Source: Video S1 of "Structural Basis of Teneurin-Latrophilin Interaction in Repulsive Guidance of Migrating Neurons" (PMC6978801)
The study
The authors solve structures of Teneurin-Latrophilin complexes, design mutants that block single interactions, and use them to test what Latrophilin binding does in embryonic cortical neurons.

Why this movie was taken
It compares neurons leaving E15.5 mouse cortical explants on dishes coated with a test protein, then laminin. The file joins two movies, each with three columns. First: FC (control), Lphn1 (Lec-Olf fragment), Lphn1TL-FL (designed to bind neither Teneurin nor FLRT). Second: FC, Lphn1FL (non-FLRT-binding), Lphn1TL (non-Teneurin-binding). Top row (BF): brightfield. Bottom row: the same fields with automatic Imaris tracks as lines coloured by average speed, from violet/blue (0) through green to red (18 µm per 5 min). There is no fluorescent marker. Imaging began after 4 h in culture, one image every 5 min; the printed clock (apparently h:min) reads 00:00 in the first frame and 08:15 in the last, and probably restarts with the second movie. No scale bar is visible in the frames supplied.

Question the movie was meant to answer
How do neurons move out of the explants on each coating, and do speed or distance differ between coatings?

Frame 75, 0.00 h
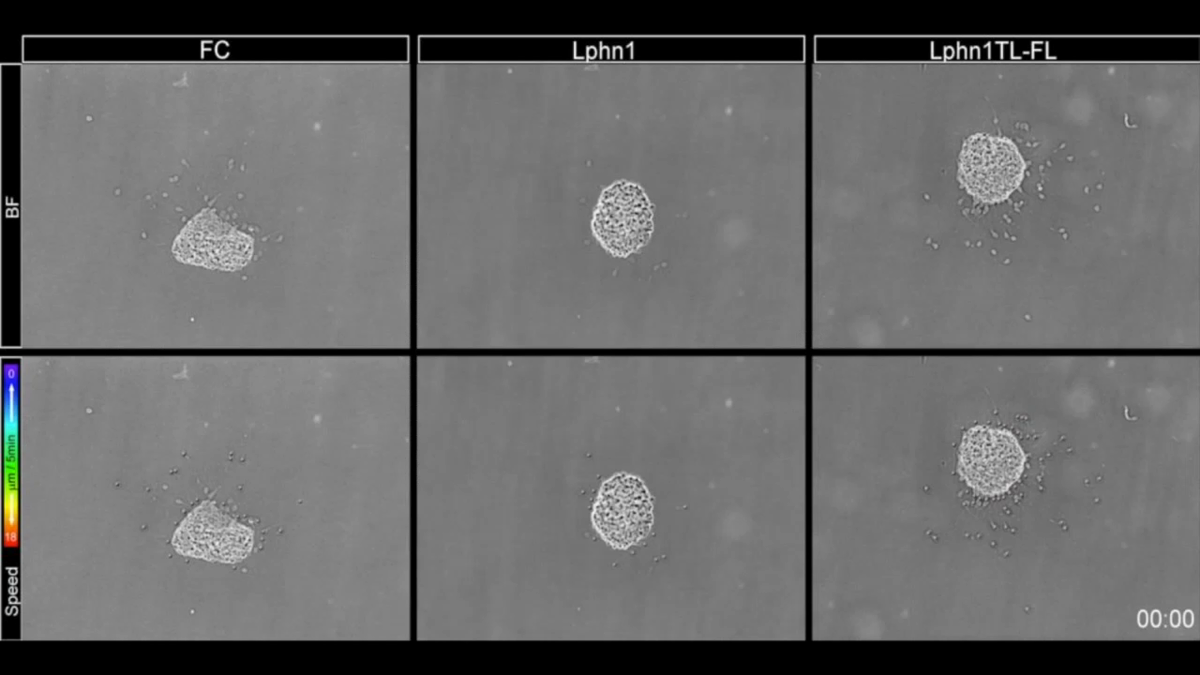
Each explant is a piece of E15.5 cortex, a dense mass of young neurons and probably progenitors, from which neurons crawl onto the dish. Migrating cortical neurons typically extend a leading process, grip laminin through integrins, and pull the nucleus and soma forward in steps. The coated Lphn1 fragment lacks the receptor's membrane and signalling parts, so it acts only as an external ligand. From other work, its lectin domain binds Teneurins and its olfactomedin domain binds FLRTs, both of which are carried by cortical neurons. Comparing Lphn1 with the double mutant and FC therefore asks whether engaging these receptors changes how neurons leave and travel, beyond the effect of simply having protein on the dish.

Migration is already under way after 4 h in culture. On Lphn1TL-FL, dozens of small round or slightly elongated cells surround the explant, some roughly a diameter away. On FC, emigrants are also numerous, mostly off one side, whereas only a handful have left the Lphn1 explant. This would fit Lphn1 binding holding back exit or slowing travel, but a single explant per coating, differing in shape and perhaps in attachment, could also explain it. No tracks have accumulated, so speed cannot yet be judged.

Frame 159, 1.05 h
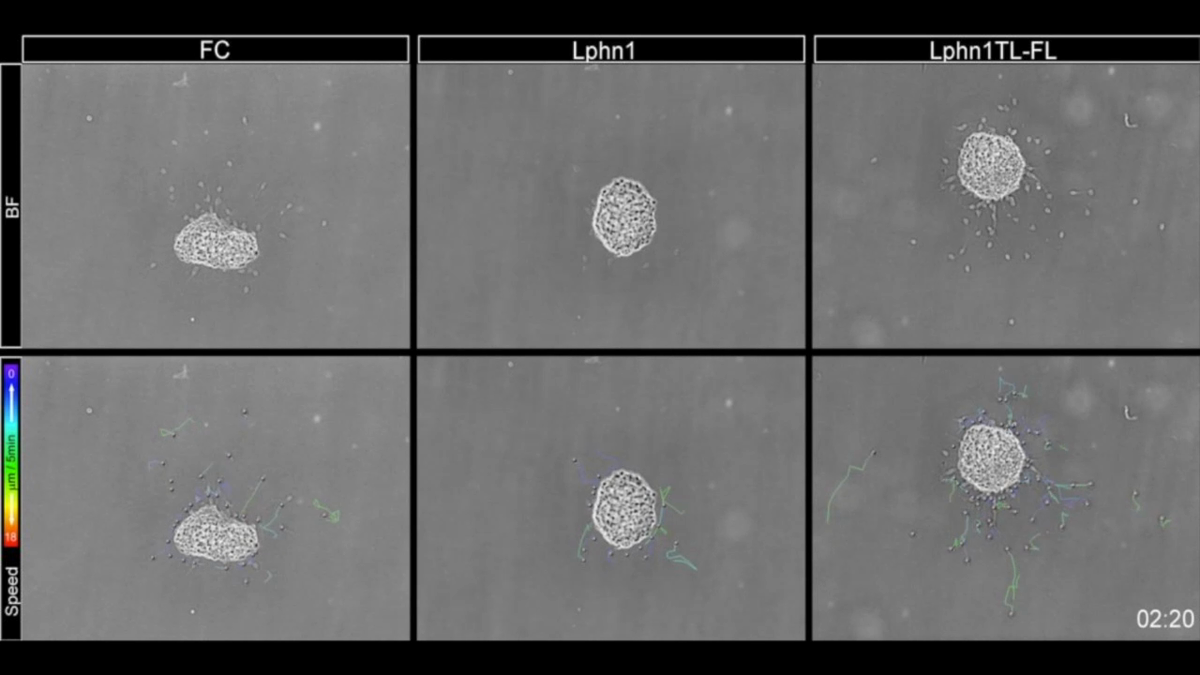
By 02:20 on the printed clock, neurons on all three coatings are crawling, but their paths meander. On FC, one emigrant well clear of the explant winds into a tight tangle and others curve or double back, as expected of cells exploring a uniform laminin surface without a guiding gradient. On Lphn1TL-FL, some tracks run further out, while many slow ones stay near the explant. One Lphn1TL-FL neuron runs outward for about an hour to beyond an explant diameter, then arcs round and heads back, so its long track points inward by the end. The slow cells may be pausing between somal steps or still held by neighbours through adhesion, though spots on the explant's textured edge could also be tracked.

The Lphn1 explant still has few emigrants, and several that had left come back. One above, one to the right and one below each regain the border within about 90 minutes, the lower one after looping out. Some of these tracks fall in the same middle speed range as on the other coatings, which weakens the idea that Lphn1 slows every cell. The sparse halo therefore reflects returns as well as poor exit. Teneurin or FLRT engagement could make the coating less favoured than fellow cells, but one explant and so few neurons cannot settle it. Older tracks disappear, so visible length understates distance travelled.

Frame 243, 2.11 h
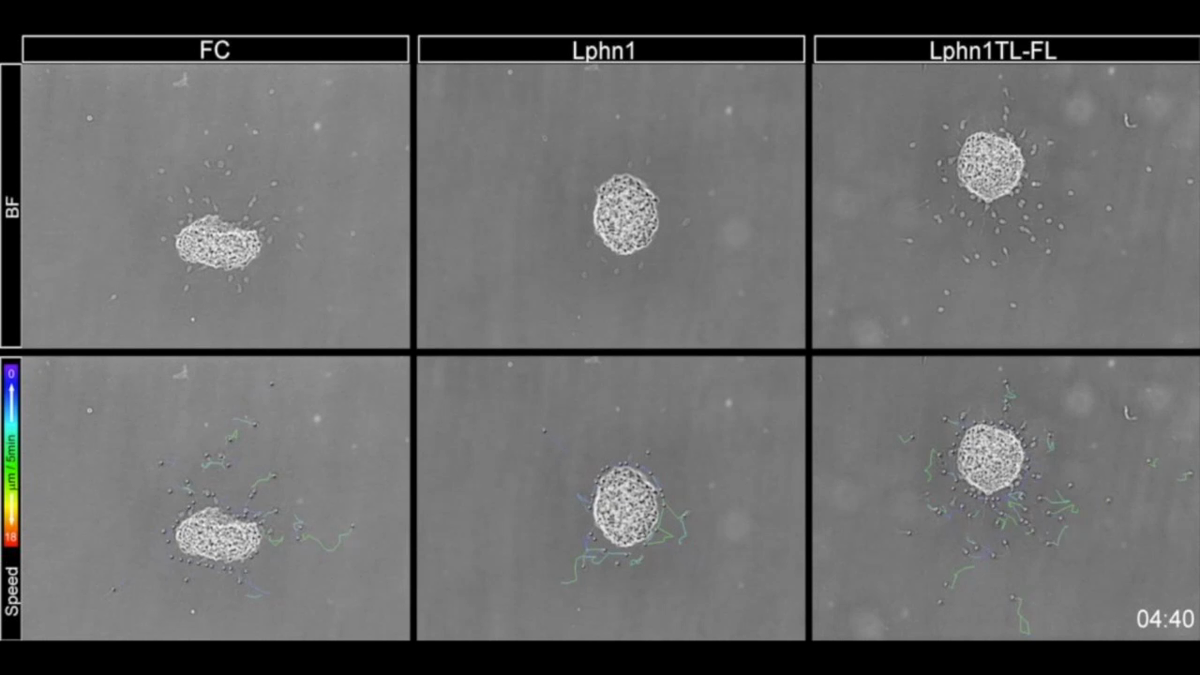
Neurons keep crawling on all three coatings to 04:40, but much of their movement is spent turning, so the emigrant halos spread little. On Lphn1TL-FL, one neuron that began far from the explant wanders back toward it, and others loop or fold back. Motility is therefore not simply outward: with no evident guiding cue, neurons behave more like persistent random walkers, probably as leading processes are retracted and replaced. The FC emigrants show similar winding paths.

On Lphn1, most of the sparse emigrants remain near the explant, and several tracks skirt its border. One neuron runs out from the lower edge to about three quarters of an explant diameter by 03:10, then doubles back, so an ordinary outward run is undone within the same interval. The exception is a neuron that creeps straight out from the upper left border and is about one diameter away by 04:40, although its track is among the slow ones. The engine for crawling is working, and a slow cell that holds its direction gains more distance than a faster one that turns. Weak net departure remains the better reading, with return to the explant contributing. Neurons may prefer contact with fellow cells when the coating engages Teneurin or FLRT, or withdraw from the coating itself, but random turning among few cells would look the same.

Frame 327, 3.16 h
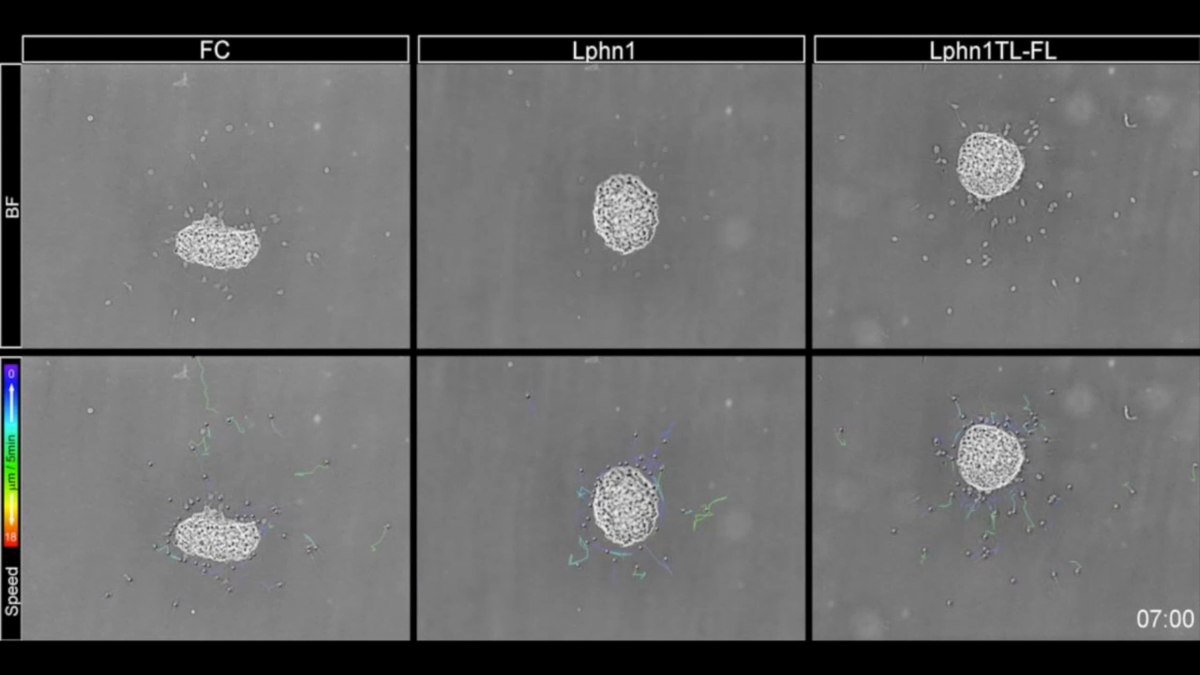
Between 04:40 and 07:00 some neurons switch from winding to sustained outward runs, so the halos on FC and Lphn1TL-FL now disperse more. On Lphn1TL-FL, one emigrant travels about an explant diameter farther away along a fairly straight path, while short tracks point outward from the explant's lower border. Elongated, steadily polarized cells with one stable leading process probably make such runs. Crowding or contact repulsion near the explant could also bias direction outward. On FC, two neurons above the explant run out of the field, the second at about 06:50 after a nearly straight hour, so emigrants still in view understate how far FC cells spread. Another reaches near the side edge but turns back before heading out again.

On Lphn1, a few more neurons leave, some fanning outward, but many tracks at the border are slow. One gets about two thirds of an explant diameter from the upper border by 06:20 and then turns back. One neuron well clear of the explant moves at middle speed while tangling over the same ground, whereas the slow, straight upper left neuron keeps going and is now about one and a half diameters out. Slow border cells occur on all three coatings, so attachment to neighbours probably contributes. The sparse Lphn1 halo still fits restrained departure, though at least one neuron on Lphn1 can sustain an outward course for hours.

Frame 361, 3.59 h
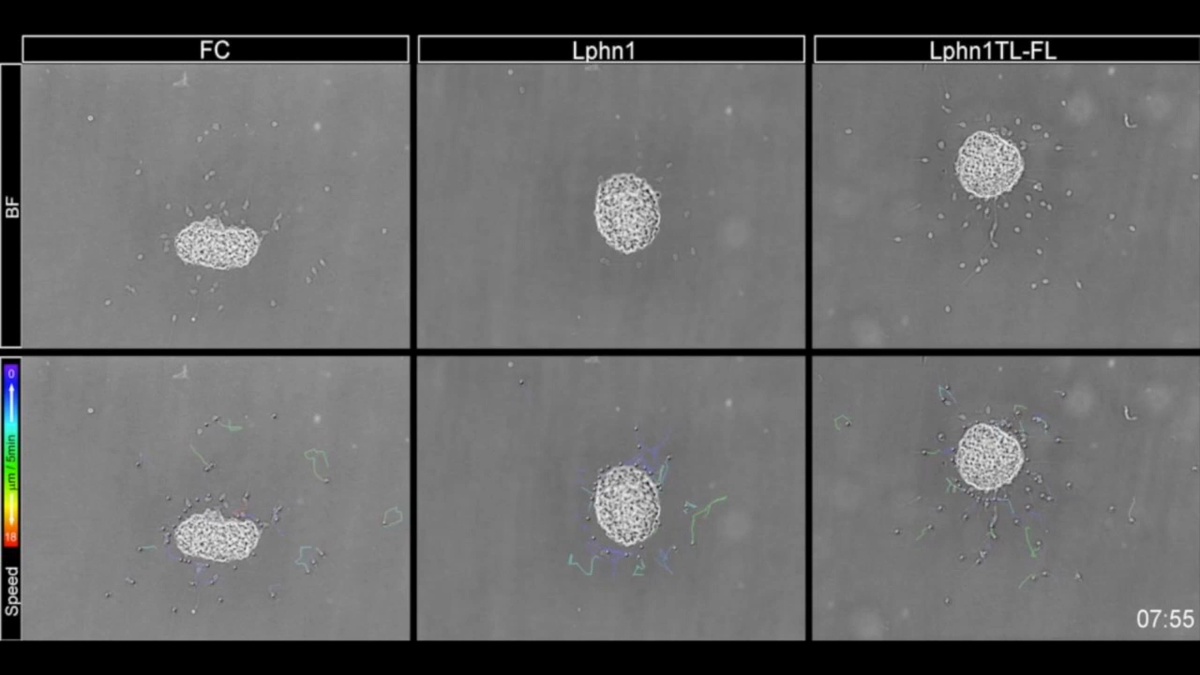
Over these 55 minutes neurons mostly turn rather than gain ground. On FC, the emigrant nearest the side edge of the field bends round until its path nearly closes, and two others make similar loops. Outward runs therefore look like temporary phases of polarity, probably ending when a new leading process outcompetes the old one. On Lphn1TL-FL, some cells still move outward, and several line up below the explant in a wavy string, joined by a thin process and with another process extending beyond the outermost cells. They may be following one another or a shared neurite, though chance alignment is possible.

On Lphn1, slow tracks accumulate along the upper border, while the faster outlying neuron leaves its tangle and runs roughly parallel to the explant rather than away. The slow neuron far to the upper left came out of this explant hours ago and still creeps outward, now more than one and a half explant diameters away, so attachment to neighbours cannot explain all slow movement. Slowness and poor dispersal are thus separable: the slowest-looking emigrant is the farthest because it hardly turns. Emigrants clear of the Lphn1 border have covered about as much ground per half hour as those on the other coatings, which argues against general slowing, but they gain less outward distance. Numbers are small.

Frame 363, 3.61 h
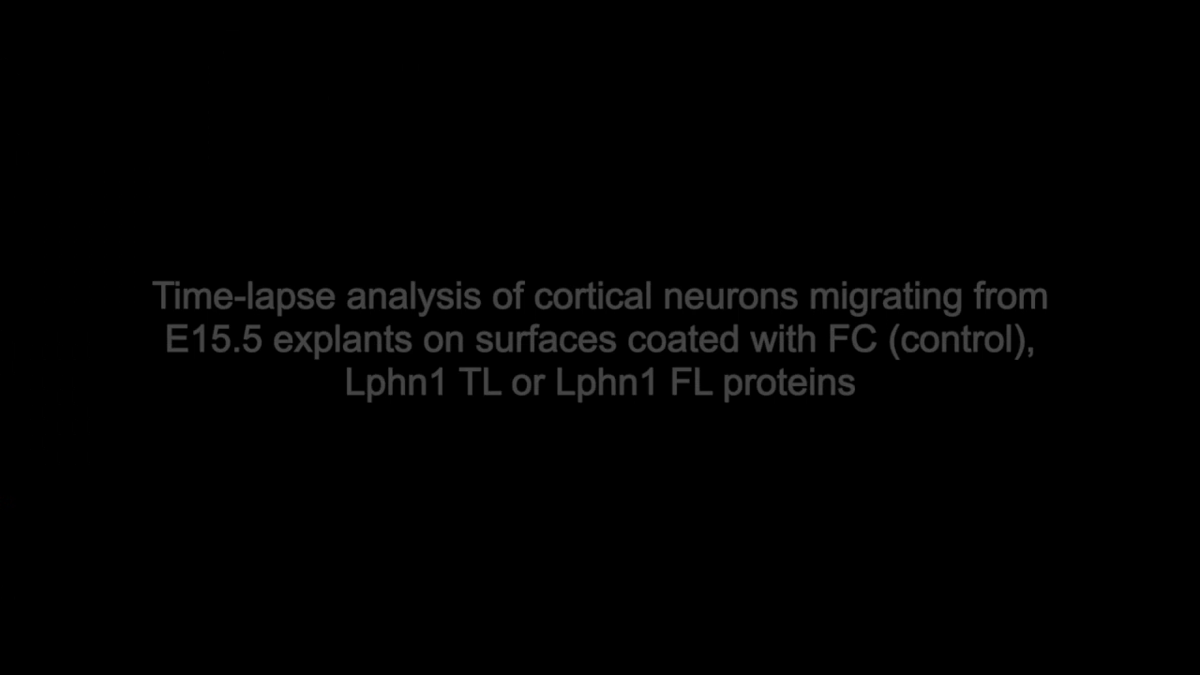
No neurons are visible in this frame, because a title card separates the first experiment from the second, so it adds nothing about how cells moved. The first movie leaves the Lphn1 explant with the sparsest halo, while neurons spread more readily on FC and on Lphn1TL-FL. That suggests receptor engagement, rather than Lphn1 protein as such, restrains departure, though still from one explant each.

The next comparison separates the two contacts. Lphn1FL should still engage Teneurin on neurons, and Lphn1TL should still engage FLRT. If Teneurin binding alone restrains neurons, they should disperse freely on Lphn1TL but not on Lphn1FL; FLRT binding alone predicts the reverse. From other work, Teneurin, FLRT and Latrophilin can form a three-way complex. If restraint needs both contacts together, neurons should disperse on either mutant; if either contact suffices, both should hold them back.

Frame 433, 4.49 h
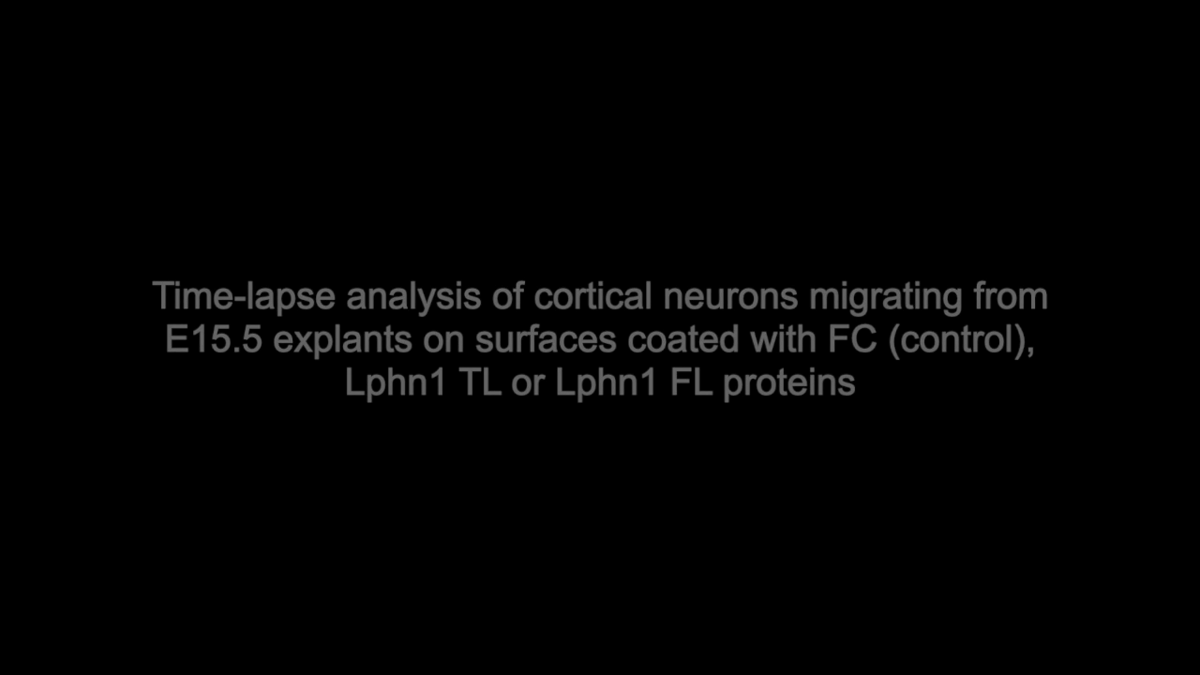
No neurons come into view in this interval: the title card for the second experiment is still up, so the nominal 53 minutes are not culture time and say nothing about migration. The predictions I set out for Lphn1TL and Lphn1FL remain untested.

When the explants appear, exit and travel should be judged separately, because neurons could leave freely yet crawl slowly, or the reverse. The second set has its own FC explant but no unmutated Lphn1, so each mutant can be compared directly only with FC; comparison with the sparse Lphn1 halo crosses experiments and different explants. Emigrants present at the start will also reflect the 4 h before imaging, when neurons had already met the coating. A sparse starting halo could therefore mean early restraint by the remaining Teneurin or FLRT contact, or simply a poorly attached explant.

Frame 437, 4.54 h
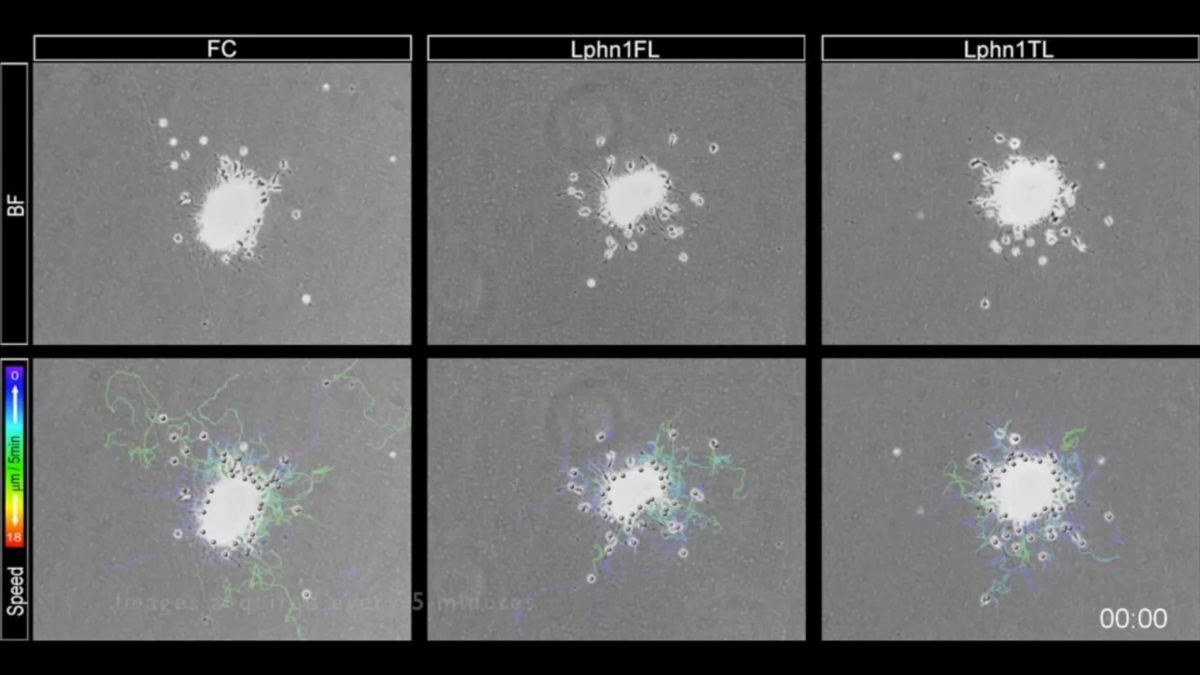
Neurons have already left all three new explants during the 4 h before imaging, so neither mutant coating blocks exit outright. On Lphn1FL, round and short elongated emigrants surround the explant. On Lphn1TL, many cluster just off its lower border, and on FC several have gone farther, mostly to one side. Fine processes radiate from the FC explant, probably leading processes or neurites gripping laminin ahead of the cell bodies. The sparse starting halo that would have suggested early restraint is not evident on either mutant, though the explants differ in size and shape.

Tracks are already drawn although the clock reads 00:00, so they cannot be movement made since that time; they are probably overlaid from the rest of the recording. If so, some FC neurons will wander widely at middle speeds, while Lphn1FL and especially Lphn1TL neurons will stay closer, with many slow tracks. That would hint that either remaining contact can limit dispersal, but the coming frames must show it.

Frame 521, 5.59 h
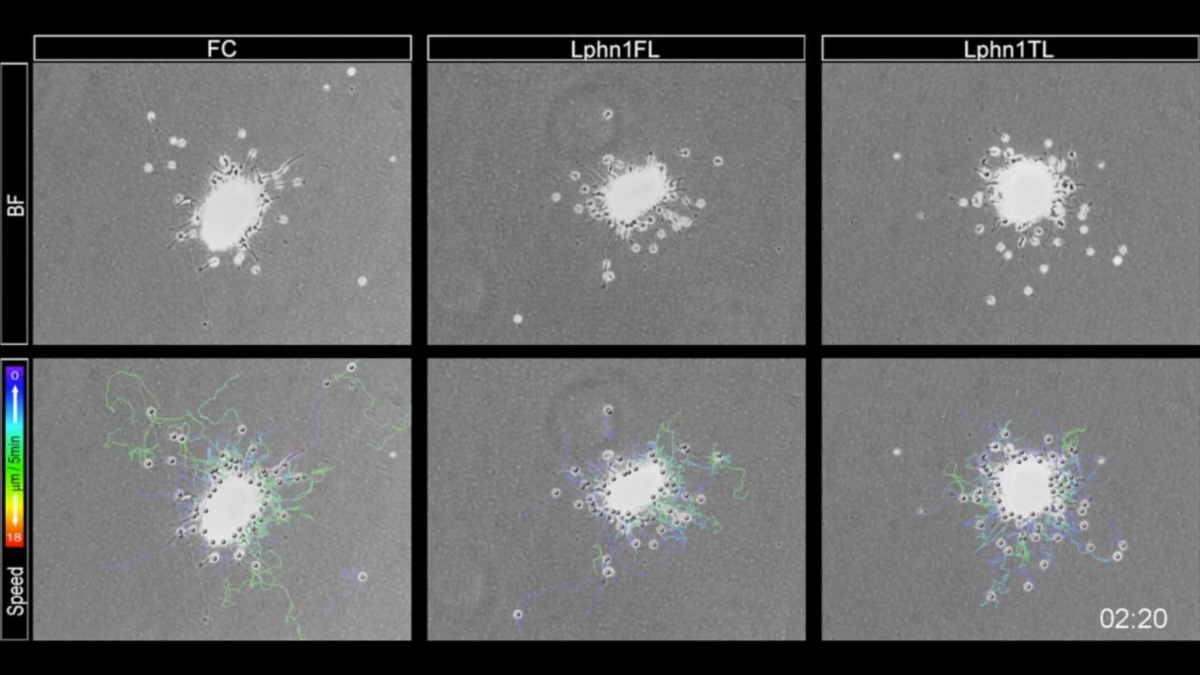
Neurons now migrate outward on both mutant coatings, so neither remaining contact abolishes crawling. On Lphn1TL, the halo below the explant opens over the first hour or so, several cells settling farther out, including two at lower right. On Lphn1FL, most emigrants remain near the explant, but one already-separated neuron runs away from it until about 01:10, then only creeps, covering perhaps a third as much ground in the next 70 minutes. Such run-and-pause behaviour probably reflects changing leading-process traction, and explains how a cell can cover real ground yet carry a slow average.

On FC, one neuron leaves the upper border and travels almost straight outward to near the field edge, while elongated cells behind it point the same way; they might share a neurite path. Another FC outlier also runs away until about 01:10, then slows and curves, so run-and-pause is not peculiar to Lphn1. Those above the explant gain little net distance.

The runners follow lines drawn beforehand, supporting my view that the unchanged overlay shows whole tracks. My expectation that Lphn1TL neurons would stay closest looks weaker for now: their average outward gain matches that on FC and exceeds that on Lphn1FL. That favours Teneurin binding as contributing to restraint, though unequal starting halos limit comparison.

